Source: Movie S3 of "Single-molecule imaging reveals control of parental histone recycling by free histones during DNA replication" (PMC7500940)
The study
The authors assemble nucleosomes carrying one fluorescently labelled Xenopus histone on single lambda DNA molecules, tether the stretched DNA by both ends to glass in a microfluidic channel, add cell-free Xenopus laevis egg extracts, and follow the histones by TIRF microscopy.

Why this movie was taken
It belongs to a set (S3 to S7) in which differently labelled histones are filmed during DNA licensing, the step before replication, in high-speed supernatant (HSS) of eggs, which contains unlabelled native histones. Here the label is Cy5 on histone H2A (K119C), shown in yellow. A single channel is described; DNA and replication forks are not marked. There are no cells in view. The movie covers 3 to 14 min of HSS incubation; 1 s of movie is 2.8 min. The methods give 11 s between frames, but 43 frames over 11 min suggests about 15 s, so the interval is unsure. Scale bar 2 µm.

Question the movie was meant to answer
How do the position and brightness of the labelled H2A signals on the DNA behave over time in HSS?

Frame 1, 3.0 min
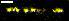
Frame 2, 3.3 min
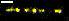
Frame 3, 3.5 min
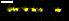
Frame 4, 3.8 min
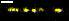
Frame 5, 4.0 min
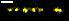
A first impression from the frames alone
Nearly all labelled H2A leaves the DNA before replication, in place and without long-range sliding. Seen: groups keep their order and stay close to their starting sites while the earlier notes put the total at about 60% by 5.1 min, 20% by 6.4 min and under 10% at 14.0 min. Known: HSS supports licensing but normally not replication, so fork passage should not be needed for this loss. Inference: dark H2A-H2B dimers, probably carried by chaperones, replace labelled ones. The companion movies summarised in the notes, where H3 and H4 are largely kept and H2B falls, favour dimer loss over whole-nucleosome eviction or bleaching. If so, parental H2A marks could be largely erased before a fork arrives.

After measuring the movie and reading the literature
Labelled H2A fades in place before replication
In egg extract that prepares DNA for replication, the glowing H2A histones on this one DNA molecule fade about ten-fold within 11 minutes without travelling along the DNA, which the authors already measured on 127 molecules and attributed mainly to swapping with unlabelled histones.

The tests that would settle the cause (H2A and H3 in two colours on one DNA, extract without free H2A-H2B, labelled incoming dimers) cannot be run on these files, and I did not find them in the passages of the paper that I read; its depletion experiment concerns H3/H4 during replication. What follows is therefore firm on the loss and inferential on the mechanism.

Before replication, DNA in frog egg extract is 'licensed'. During this step the Cy5-labelled H2A on one stretched molecule falls to 0.56 at 5.1 min, 0.20 at 6.4 min and 0.06 at 14 min, 0.08 with background removed. Near-complete loss holds for 3 of 5 groups; 2 of 5 keep 0.20 and 0.33. 5 of 5 groups stay within 0.7 µm, with net drift of 0.22-0.56 µm, while the same tracker finds the 3.06 µm fork-pushed slide in S10. Clipping does not make the loss. The molecule is a fast example: half-life 92-120 s against a mean of 287 s over 127 molecules.

In the companion movies H2B falls to 0.03 (1 of 1), while H3 and H4 keep 0.62-0.76 (3 of 3). That contrast is exaggerated: these three movies are clipped early, and the authors' traces of the same molecules end near 0.4-0.57. The difference still stands in their averages over more than 120 molecules per label. Bleaching in buffer is only about 10% for 5 of 5 labels. Eviction of whole nucleosomes should remove all histones alike. The main cause is thus very probably departure of H2A-H2B dimers and exchange with native histones. Untested: that a dark dimer replaces each lost one, that chaperones carry it, and that H3 stays at the same sites. Since H3/H4 also lose about half, some eviction may contribute.

The paper already has this. Fig. 2B is this movie; the text reports confined position, local drift, loss faster than bleaching, and exchange as predominant; the supplement suggests chaperones and remodellers. Faster H2A-H2B than H3-H4 exchange was known in cells, as PMC9994263 recounts, and purified nucleosomes swap dimers in tens of seconds (PMC10406861).

The added inference, erasure of parental H2A marks before a fork arrives, is unsupported: no mark is followed, and in cells H2AK119ub1 and H2BK120ub1 are recycled accurately. The observation stands; nothing new is established.

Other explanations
1) Photobleaching as main cause, about 2%. Seen against: about 10% loss in buffer for 5 of 5 labels; H2A and H3 with the same Cy5 differ. Untested here: bleaching in extract. 2) Whole-nucleosome eviction as main cause, about 7%. Against: all four histones should leave together, yet H2A/H2B fade about three times faster over more than 120 molecules each. For: H3/H4 also lose about half, and histones were on different molecules; a minor contribution is likely. 3) H2A-H2B loss without replacement, about 10%. Not separable in this movie; free native histones at about 1-6 µM favour replacement (blots for H2B, H3 and H4 only). 4) Focus, drift or display artefact, about 1%. Against: groups fade at different times while the others stay sharp and in place; fields were drift-corrected.

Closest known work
PMC7500940 (source, opened): same movie, loss, lack of sliding and exchange explanation; only the mark-erasure inference is left, and it is untested. PMC9994263 (opened in part): says H2A-H2B undergo extensive replication-independent exchange and H3-H4 limited exchange, citing Kimura and Cook 2001 (not opened); it reports accurate recycling of H2AK119ub1 and H2BK120ub1 at forks, against erasure in cells; differs in being genomics in cells. PMC10406861 (opened in part): H2A-H2B exchange between purified nucleosomes in tens of seconds, faster with Nap1; no extract. PMC10293259 (opened in part): H3.1, H3.3 and H2B exchange in mouse stem cells; less close. PMC7881002 (abstract only): H2A.B-H2B exchanges unaided with canonical dimers. Left as new: nothing established.

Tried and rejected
Saturation, repeated frames, background and sliding as explanations in S3: rejected. Window centroids: dropped as bounded by construction. Dye counting from step sizes: too noisy. Three-parameter fits for S4-S7 hit the bound on the plateau and were not used. Against my reading: (a) H3/H4 movies are clipped and overstate retention; unclipped columns are few (5, 8, 10) and inconsistent: S5 0.82, S6 0.43, S7 1.19, so no corrected value is claimed. (b) H3/H4 tracks include shifts of 0.83-1.33 µm (S5 one of 6, S6 one of 6, S7 one of 7), which may be merging or track switching; so 'no sliding' is claimed only for the 5 S3 groups. (c) Frame counts differ (S5 31, S6 60, S7 60 against 43), so light dose may differ; S6 and S7 have more frames yet lose less. (d) S4 fell more slowly than S3 (half at 8.0 against 5.4 min), opposite to the paper's mean order of half-lives: single molecules vary.

